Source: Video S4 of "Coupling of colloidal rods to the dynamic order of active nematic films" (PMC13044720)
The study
The authors place micrometre-scale magnetic rods in the water layer about 5 µm above an active nematic film, and use them to examine the film's flow, its local alignment direction (the director) and the forces it generates. The film is a cell-free, dense layer of microtubule bundles at an oil-water interface, driven by kinesin motors and ATP.

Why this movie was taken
In Video S4 a hand-held magnet is used to orient the rod roughly perpendicular to the film, so that it points out of the image plane. The view is from an inverted microscope and appears to be bright-field, without colour markers; the fine line texture is the microtubule film. A dark, straight rod lies in the image plane in the first frame; when the magnet acts is not stated. Single panel, 172 frames; Video S4 was acquired at 1 frame per second (about 3 min if the match is right). No printed clock or scale bar.

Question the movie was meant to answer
How, if at all, does a rod held roughly perpendicular to the film move relative to the film beneath it?

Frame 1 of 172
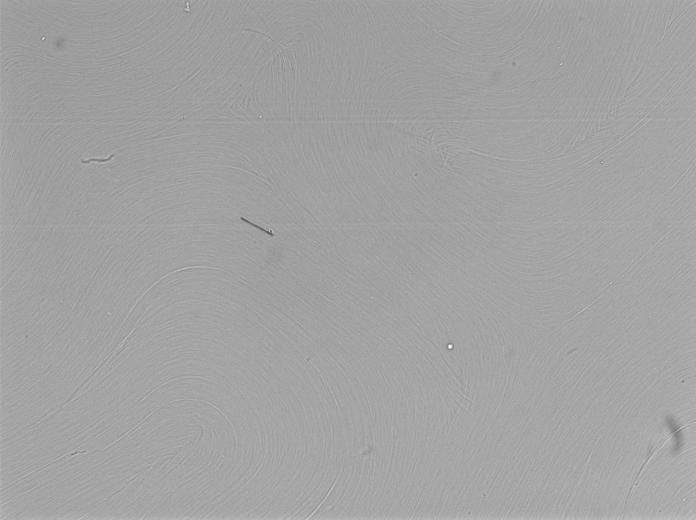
Kinesin motors, probably in clusters that bridge neighbouring microtubules as in the standard version of this system, burn ATP to walk along the filaments and slide oppositely pointing ones apart. The bundles therefore lengthen, and in other active nematics of this type an aligned, extending film is unstable: it buckles, folds and creates pairs of +1/2 and −1/2 defects, with the +1/2 defects propelling themselves. No cell directs this; the flow comes from motor work spent against viscous drag in the film and the adjoining oil and water.

Here the film is dense and well aligned over long stretches but already strongly bent, its bundles sweeping in broad arcs. Nested hairpin arches in the lower left look like the head of a +1/2 defect, and fine cracks suggest places where bundles have pulled apart. One still frame cannot show flow.

The magnetic rod still lies in plane, dark and sharp along its length, roughly parallel to the bundles beneath it. That fits alignment by the film's flow or director, though one instant could be coincidence or the magnet. Standing the rod up would remove most of its in-plane length, testing whether it is simply carried by the film-driven water flow or moves relative to the bundles below.

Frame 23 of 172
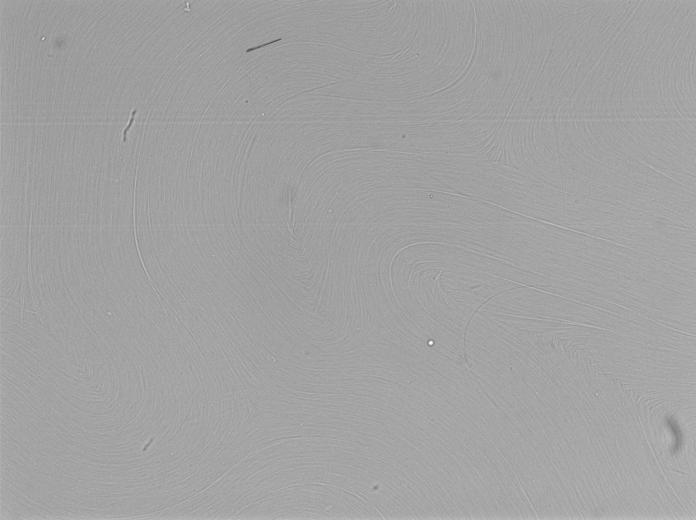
The motor-driven film has rebuilt its alignment within about 20 s (if 1 frame/s holds), and the rod goes with it. The rod turns clockwise through roughly 130°, slowly at first and then faster, while it moves toward the upper edge, mostly after frame 12. Its apparent length hardly changes, so it is still in plane and the perpendicular test has not visibly begun. It stays roughly parallel to the nearby bundles as they swing. A small speck trailing behind drifts the same way, suggesting that film-driven water flow carries both. A wavy fibre to the left also rotates to match its neighbouring bundles, but in the opposite sense, which argues against one uniform magnetic torque turning everything.

Meanwhile a sharp fold with nested arches, probably a +1/2 defect, travels leftward across the centre, and a second hairpin follows from the right. The lower-left hairpin seen earlier advances the other way, right and then down, and reaches the lower edge by about frame 9, leaving a stack of chevrons where bundles bend above its track. Extensile stress probably drives all three head-first.

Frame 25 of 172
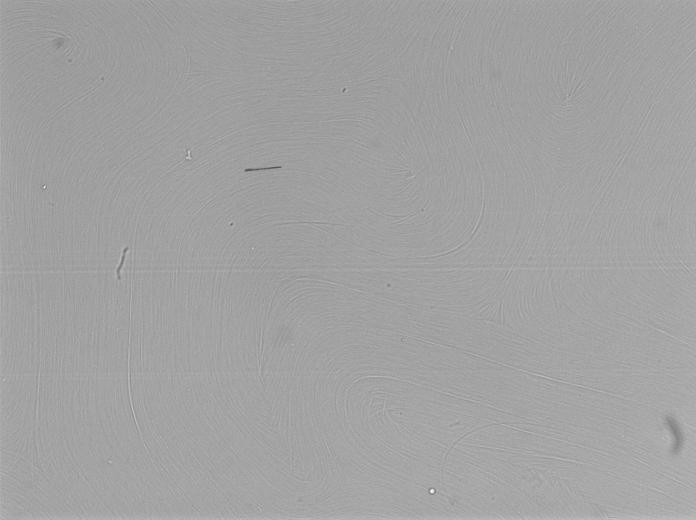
The film keeps flowing steadily. The large downward jump of the whole pattern between frames 24 and 25 is almost certainly the stage being moved to keep the rod in view, since sample debris shifts together while blurred marks on the optics stay put.

Measured against that debris, the rod continues toward the upper edge at nearly the same pace in both steps and turns clockwise by about 15°. Its length is unchanged, so it is still in plane. It remains roughly parallel to the bundles beneath. The small speck behind it matches the upward drift but also slips leftward, which suggests that the water flow shears over short distances, or that the speck sits at another height.

Meanwhile both hairpins advance leftward, the second faster and also slightly upward. Sustained motor-driven extension probably pushes them head-first, stirring the water that carries the rod. The perpendicular test has still not visibly begun.

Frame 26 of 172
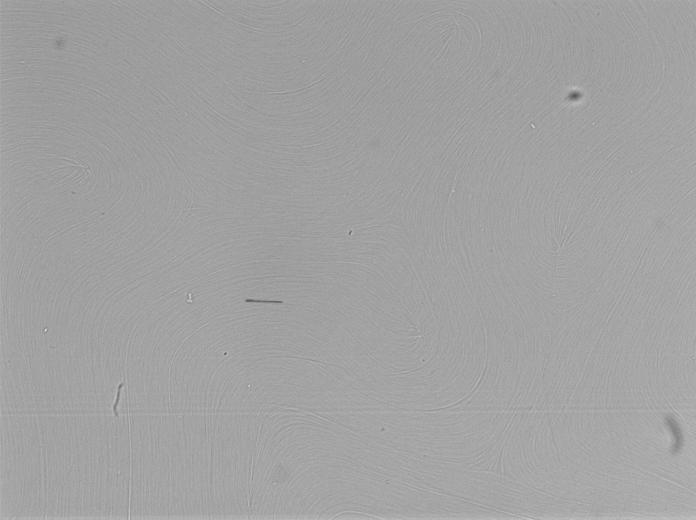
The film keeps driving the rod as a passenger. The whole pattern jumps downward again, almost certainly another stage move, since debris and the straight line across the film shift together while blurred marks on the optics stay put. Against that debris, the rod continues a short step toward the upper edge and turns clockwise by roughly 8°, a pace similar to before. Its length is unchanged and it remains close to parallel with the bundles beneath, so it is still in plane.

The surrounding motion offers a cause for the turn. On the rod's right, a hairpin fold, probably a +1/2 defect, advances head-first downward and slightly right, while a speck between them, farther up, drifts right. Together with the rod's upward motion, this fits a clockwise swirl, probably driven by motor extension, whose vorticity would rotate the rod without magnetic torque. The trailing speck again rises and slips left, so the water flow is not uniform.

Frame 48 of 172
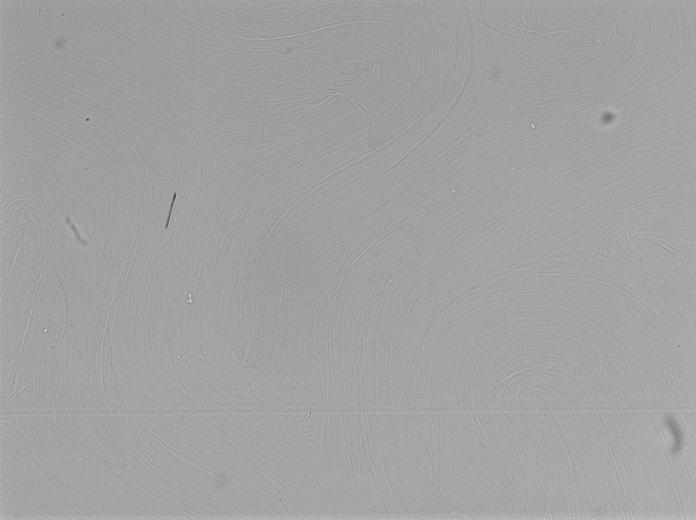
The film is still turning the rod through its own flow, with a clockwise swirl as the likeliest cause. The rod is swept leftward and then toward the upper edge, slowing near the end. It turns clockwise through about 100° in 22 frames, roughly 5° per second if the timing holds, and stays close to parallel with the bundles as they reorient. Opposed motion on the swirl's two sides supports this: the rod rises on one side, while a speck and, from about frame 41, a compact hairpin, probably a +1/2 defect, descend on the other.

The small speck no longer trails: it overtakes the rod, so neighbouring water moves at different speeds or the two sit at different heights. The wavy fibre also rises but turns counterclockwise by about 40°, again arguing against a shared magnetic torque. The rod keeps its full length, so the perpendicular test has not visibly begun. Parallel alignment alone cannot separate steering by flow from steering by the director.

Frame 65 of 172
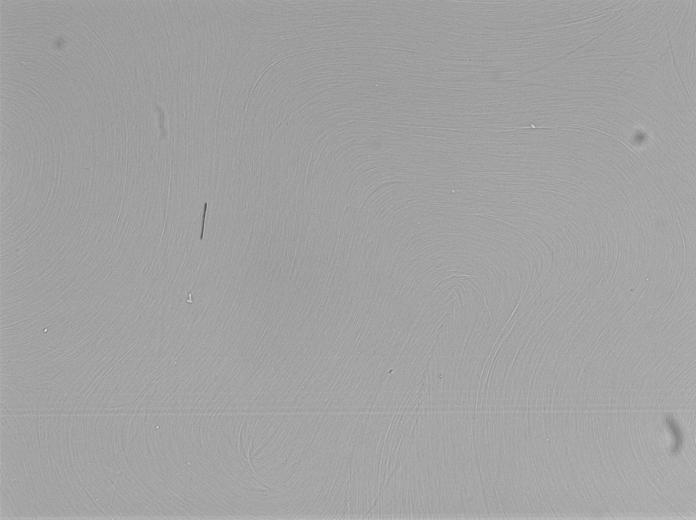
The film seems to be stretching along its own bundles, and that strain probably steers the rod. Until about frame 57 the rod creeps up and leftward, turning clockwise by about 12°. Then it reverses, speeding down and rightward and turning back counterclockwise by nearly 20°. Meanwhile the wavy fibre, rising beside a hairpin that advances head-first upward early on, turns clockwise by nearly 40° to upright by about frame 62, then tips back counterclockwise by roughly 15°.

Rod and fibre first draw together sideways, then separate along the bundles while both drift right. Inward flow across the bundles and outward flow along them would turn each toward the stretching axis, which could explain why they turn oppositely around frames 57-62. Before and after that they turn the same way, so the evidence for strain is brief. A single clockwise swirl, favoured earlier, does not explain the rod's reversal. The fibre is blurred, so it may sit at another height and sample slightly different flow.

Steering by flow and by director remain hard to separate, since extensile film stretches along its director. A magnetic pull cannot be excluded, but the rod keeps its full length, so it has not visibly been stood up.

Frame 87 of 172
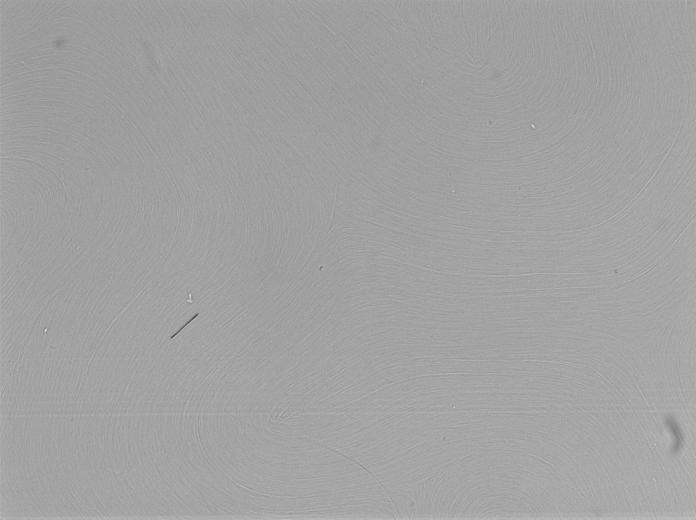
The film's flow reverses sideways and keeps carrying the rod. The rod drifts right and down, nearly stalls around frames 76-80, then speeds left and down. The wavy fibre also swings right, then left, while a speck to the rod's right rises before turning left and down. Motor-driven reorganisation of bundles probably redirects this shared flow.

The rod turns slightly counterclockwise to vertical by about frame 69, then roughly 50° clockwise, staying close to parallel with the bundles as they tilt. Meanwhile rod and fibre keep separating, supporting the stretching proposed earlier. The rod also moves left faster than the fibre above it; if that gradient holds locally, water drags the rod's lower end left more than its top, turning it clockwise. The fibre tilts about 20° the other way, matching its own bundles, so uniform magnetic torque remains unlikely.

The rod keeps its full length. Halfway through, either perpendicular orientation comes later or the Video S4 match is wrong.

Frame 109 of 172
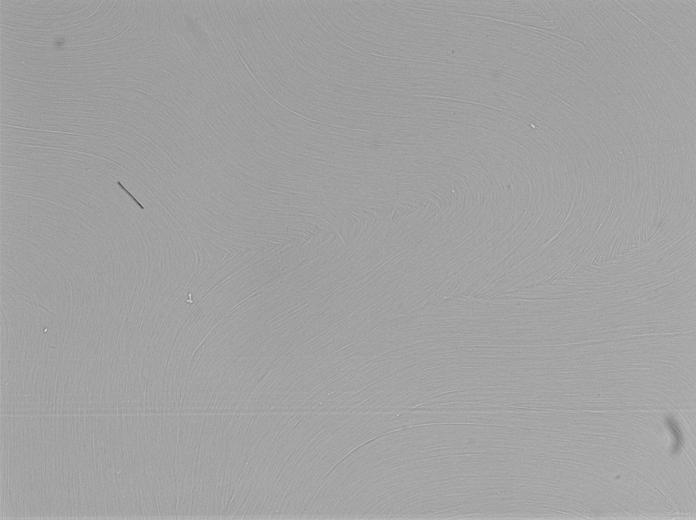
The film has formed a clockwise swirl that carries the rod around its edge. The rod runs left, curves upward near frame 94, then heads right and up, slowing from about half its length per frame to less than a fifth. A dark speck on its right sinks down and left, opposite to the rising rod, as expected across a vortex. Meanwhile a hairpin above them, probably a +1/2 defect, advances head-first right and down. In other active nematics such defects drive a forward jet flanked by counter-rotating vortices; the rod's path fits the vortex on the hairpin's lower flank.

The rod turns clockwise by about 85°, still roughly parallel to nearby bundles. The wavy fibre tilts counterclockwise, so the two end nearly parallel, again consistent with a stretching flow and not uniform magnetic torque.

By frame 109 tight chevron kinks line a fold across the centre, probably bundles buckling under motor-driven extension. The rod keeps its full length, so perpendicular orientation has still not begun.

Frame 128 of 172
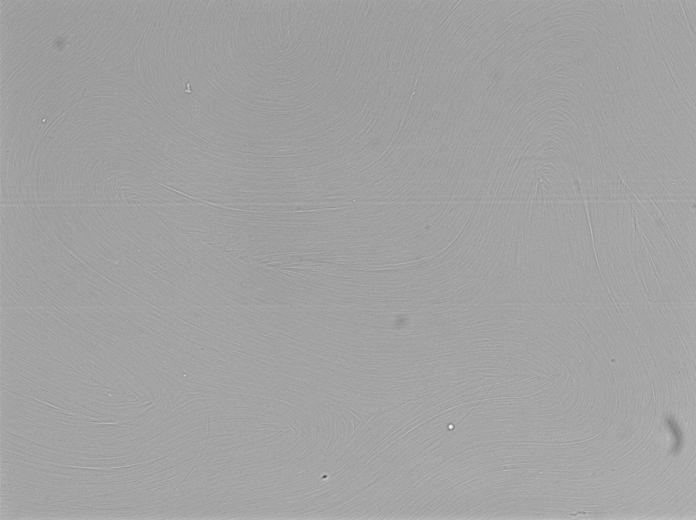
The film turns the rod's path again: it stops heading right, drifts up and left, then almost straight up, quickening to about a third of its length per frame. Until about frame 125 it stays in plane at full length but rotates counterclockwise by about 20°. Below it, a pointed fold and a bright bundle travel left while the rod climbs on the left, which fits clockwise circulation. Vorticity of that sense would turn the rod the other way, so local stretching or the director probably steers it. On the right, another arched fold advances up and right, probably pushed by motor-driven extension.

By frame 128 the view has shifted along the sample, since debris and the line jump together, and the rod is beyond the upper edge. A compact dark object low in the new area could be debris or another rod standing on end. It is unlikely to be the tracked rod, which would have had to cross more than the field's height in three frames. Perpendicular orientation remains undemonstrated.

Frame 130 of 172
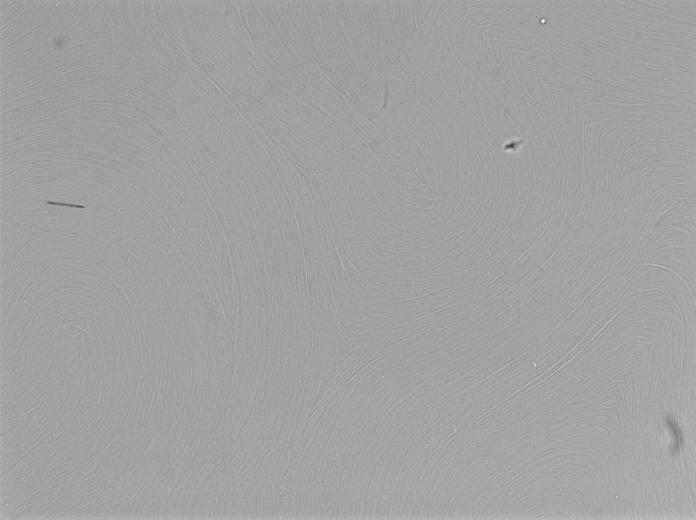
The film's motors keep two neighbouring streams running in opposite directions. Between frames 128 and 129, the long bright bundle and pointed fold in the upper half slide left and down, while hairpins lower down, probably +1/2 defects, advance right. The compact dark object drifts right at nearly the same pace as a speck farther along, while a round bright bead stays put, perhaps stuck to a surface. Whatever the object is, the moving water or film is probably carrying it.

In frame 130 the stage has swung back past its earlier position: bright marks stuck in the sample return with the same spacing as at frame 127. They place the rod where its last upward drift would have taken it, and its tilt continues the slow counterclockwise turn. It is therefore almost certainly the tracked rod, carried on by the same stream while out of view. It lies in plane, roughly parallel to the nested arches above what is probably a +1/2 defect, consistent with the earlier alignment. The compact object is now outside the view, so no perpendicular test can yet be read.

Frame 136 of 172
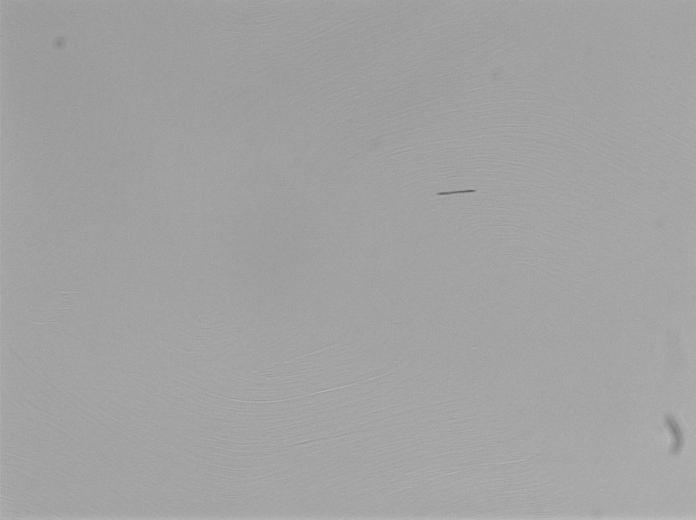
The film keeps carrying the rod while turning it, and the rod still lies in plane at full length. Measured against a stationary bead, the rod moves toward the upper edge and slightly left through frame 133, at about a third of its length per frame, while turning counterclockwise by roughly 7°. It travels mostly sideways to its long axis yet stays close to parallel with the arched bundles, so it is not simply sliding along the director. Below it, what is probably a +1/2 defect advances head-first the same way and appears to gain on the rod. Motor-driven extension probably pushes a jet at this defect that drags the overlying water.

Farther right, a larger, blurred dark object creeps left and up while a faint fibre drifts slightly right and down, so flow is weaker and not uniform there.

The stage then leaves the rod for two frames, and frame 136 shows a rod nearly parallel to arched bundles. Its length matches, its tilt continues the same slow turn, and a strongly blurred body, probably the old wavy fibre, still lies below and to its right at nearly the expected separation, so it is probably the same rod. No perpendicular test is yet visible.

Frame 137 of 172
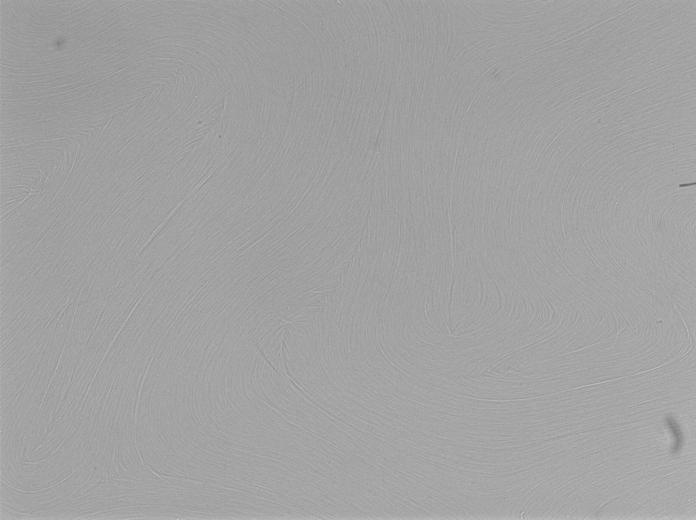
The film's organisation changes little in this step. The rod and the long bright bundle below it shift right together by similar amounts while blurred marks on the optics stay put, so this is almost certainly the stage moving. Any slip between rod and film is too small to separate from that shift.

The rod is now cut by the field edge, but its visible part is still a thin line rather than a dot, so it remains in plane. It lies along the upper limb of nested arches and tilts perhaps a few degrees more counterclockwise, too small a change to interpret from a truncated rod.

The newly visible film to the left holds several folds. One is a pointed fold capped by arches below a straight vertical bundle, probably a +1/2 defect; a kinked junction beside it may be a −1/2 partner. Such pairs are expected where extending bundles buckle, but their formation was not seen. The perpendicular test remains undemonstrated.

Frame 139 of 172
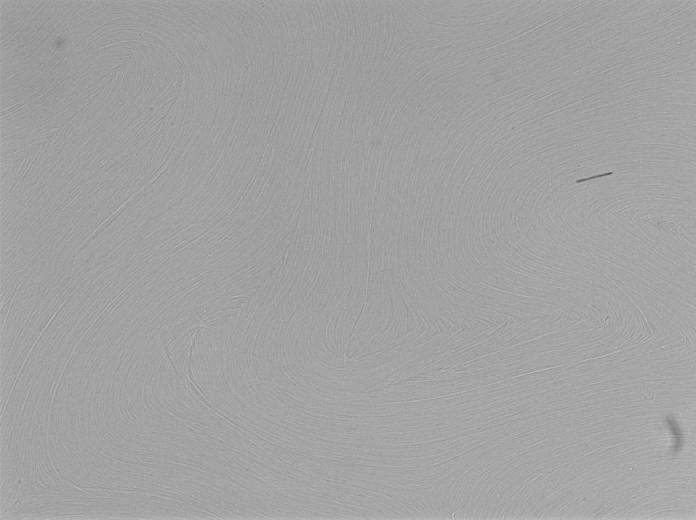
Motor-driven extension is moving neighbouring parts of the film differently, and the rod stays with its local stream. The view is still shifting, but unevenly: the rod moves left about twice as far as a pair of specks far to its left and somewhat farther than a nearer speck. Part of its leftward motion is therefore real, along the upper limb of the nested arches. These arches also appear to advance left, as expected if a +1/2 defect lies behind them, so slip against the film cannot be measured.

The rod, fully visible again and lying in plane, turns counterclockwise by about 3° per frame, still roughly parallel to the arched bundles, whether steered by flow or by director.

Below the vertical bundle, the pointed fold descends head-first and nears the kinked junction, strengthening the +1/2 reading. Beside it, curved bundles sharpen into a row of chevrons, probably buckling as streams press together. The perpendicular test has still not begun.

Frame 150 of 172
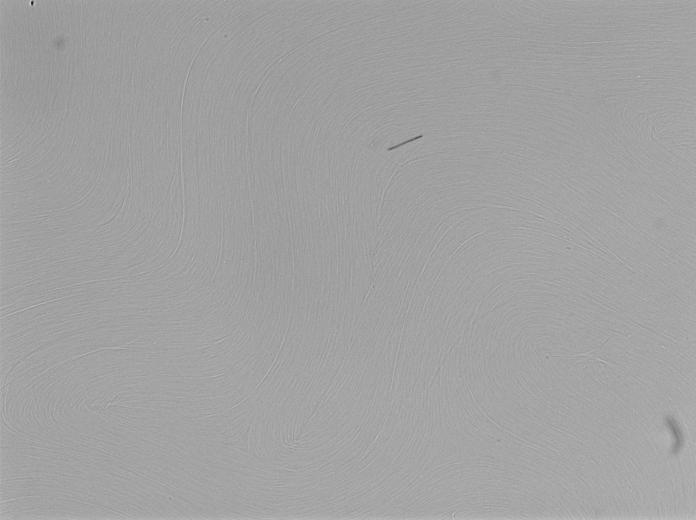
The film's streams are converging from both sides on a band of upright bundles, and the rod rides in with its own stream. The rod runs left at about half its length per frame, and from about frame 145 also climbs faster and faster. A pair of specks on the far side drifts right and up, so the gap between pair and rod more than halves. Opposite motions cannot come from a stage shift alone, though one could add to the shared rise.

Inflow across the band while bundles straighten along it fits motor-driven extension. The long bright bundle beside the specks swings counterclockwise from diagonal to nearly vertical, whereas the rod turns the same way by only about 9°. The squeeze is therefore probably concentrated between them, with the rod still following its arched bundles. Below the rod, those arches narrow into a sharp fold, then open into steep bundles.

The rod keeps its full length, so it is still in plane. A compact dark object at the upper edge, newly visible in frame 150, cannot yet be identified.

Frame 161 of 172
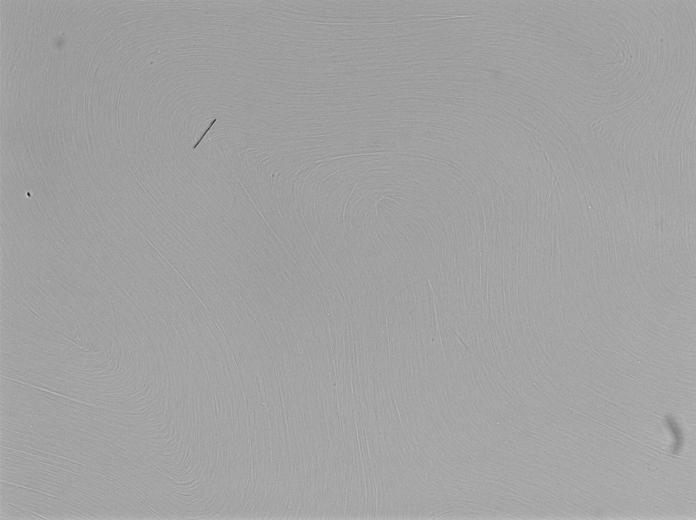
The film is extending along the band of bundles behind the rod and pushing the rod ahead, so the rod now rides increasingly broadside. From frame 154 to 161, the gap between the rod and a small speck beneath it roughly triples along these bundles, as motor-driven stretching would produce if both lie at similar heights. The band itself tilts counterclockwise from upright to diagonal, and the rod turns the same way by about 30°, ending nearly parallel to the arches above it but across the bundles below.

The compact dark object to the left sinks while the rod rises; this counterclockwise shear could help turn the rod. After frame 160 a stage move shifts everything downward. Behind the rod, a hairpin, probably a +1/2 defect, advances head-first up and left, while chevrons sharpen at the lower left, probably by buckling.

The rod keeps its full length. The compact object could be an upright rod, but a field strong enough to raise one should tilt both, so debris is likelier. The perpendicular test remains undemonstrated.

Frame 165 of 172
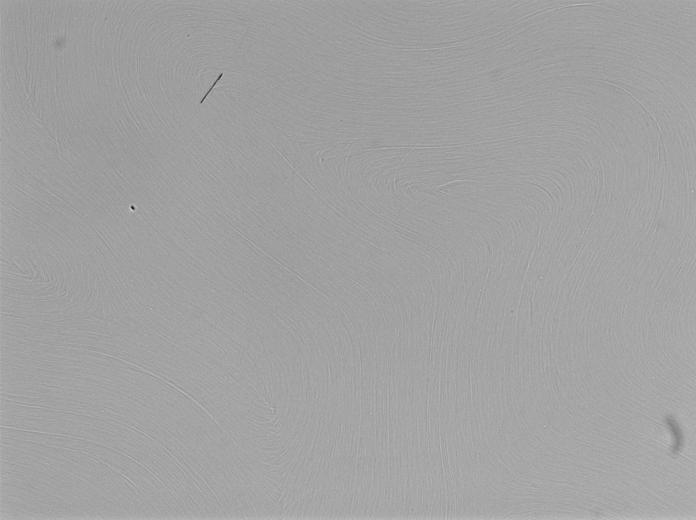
The film is extending along its diagonal bundles and carrying the rod with the leading arches, probably the head of a +1/2 defect. The rod moves up and left at about 0.6 of its length per frame, almost broadside, until a sideways stage shift at frame 165. A speck behind it moves the same way more slowly, and their gap grows by more than half along the bundles, supporting motor-driven stretching. The compact object slips down and right along neighbouring bundles, so adjacent streams are sliding past each other.

The rod's turning has nearly stopped, at under about 2°, although this counterclockwise shear persists. Shear inferred from the distant object therefore does not by itself set the rod's rotation; stretching along the arches, or the director, probably holds it parallel to them.

Behind the rod, the rounded hairpin flattens into a sharp sideways fold, while a straight bundle at lower left bends into an arc, probably by buckling. The rod keeps its length, so the perpendicular test remains undemonstrated.

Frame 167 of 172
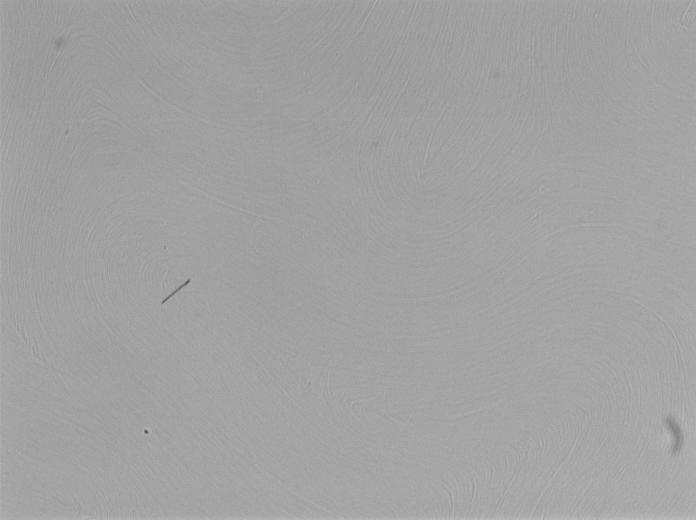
The film is probably squeezing the region just ahead of the rod, turning the rod toward the resulting stretching axis. The rod now rotates clockwise by about 6° and then 8° per frame, reversing its earlier turn and opposing the counterclockwise shear that still separates it from the compact dark object. That strengthens the case for local strain or director steering over distant shear. A tiny speck ahead gives a possible cause: the gap to the rod shrinks by about a fifth, as expected if motor-driven extension presses the advancing head, probably a +1/2 defect, into the film in front while drawing bundles out sideways. If speck and rod lie at similar heights, that strain has the right sense.

The rod keeps moving up and left at about 0.6 of its length in frame 166, roughly parallel to the inner arches; a large stage shift follows in frame 167. It looks paler there, but so do film and object, so this is probably focus. Its full length shows that perpendicular orientation has still not begun.

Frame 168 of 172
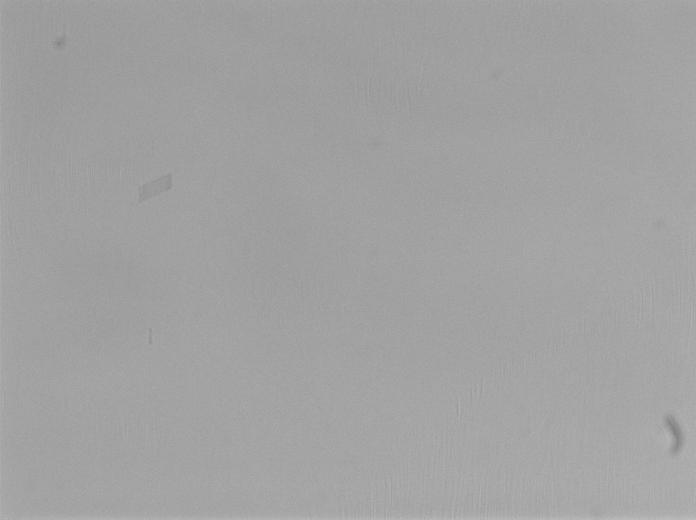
The film is probably still turning and carrying the in-plane rod, but its own organisation is unreadable here, because the stage moved vertically during the exposure. That smear turns the rod into a pale parallelogram and the compact object into a short upright streak, so the rod has neither faded nor stood up. The upright striations that remain are just bundles lying along the smear and do not show that the film has realigned.

The rod's slanted edge still gives its full length, and it has turned clockwise by roughly 15°, against 6-8° per frame before. Relative to the compact object it moves about 0.7 of its length, mostly left and slightly up, so neighbouring streams still seem to slide past each other. The faster turn fits strengthening squeeze ahead of the advancing arches, but with bundle direction lost, alignment cannot be checked and an in-plane magnetic torque cannot be excluded. The perpendicular test remains undemonstrated.

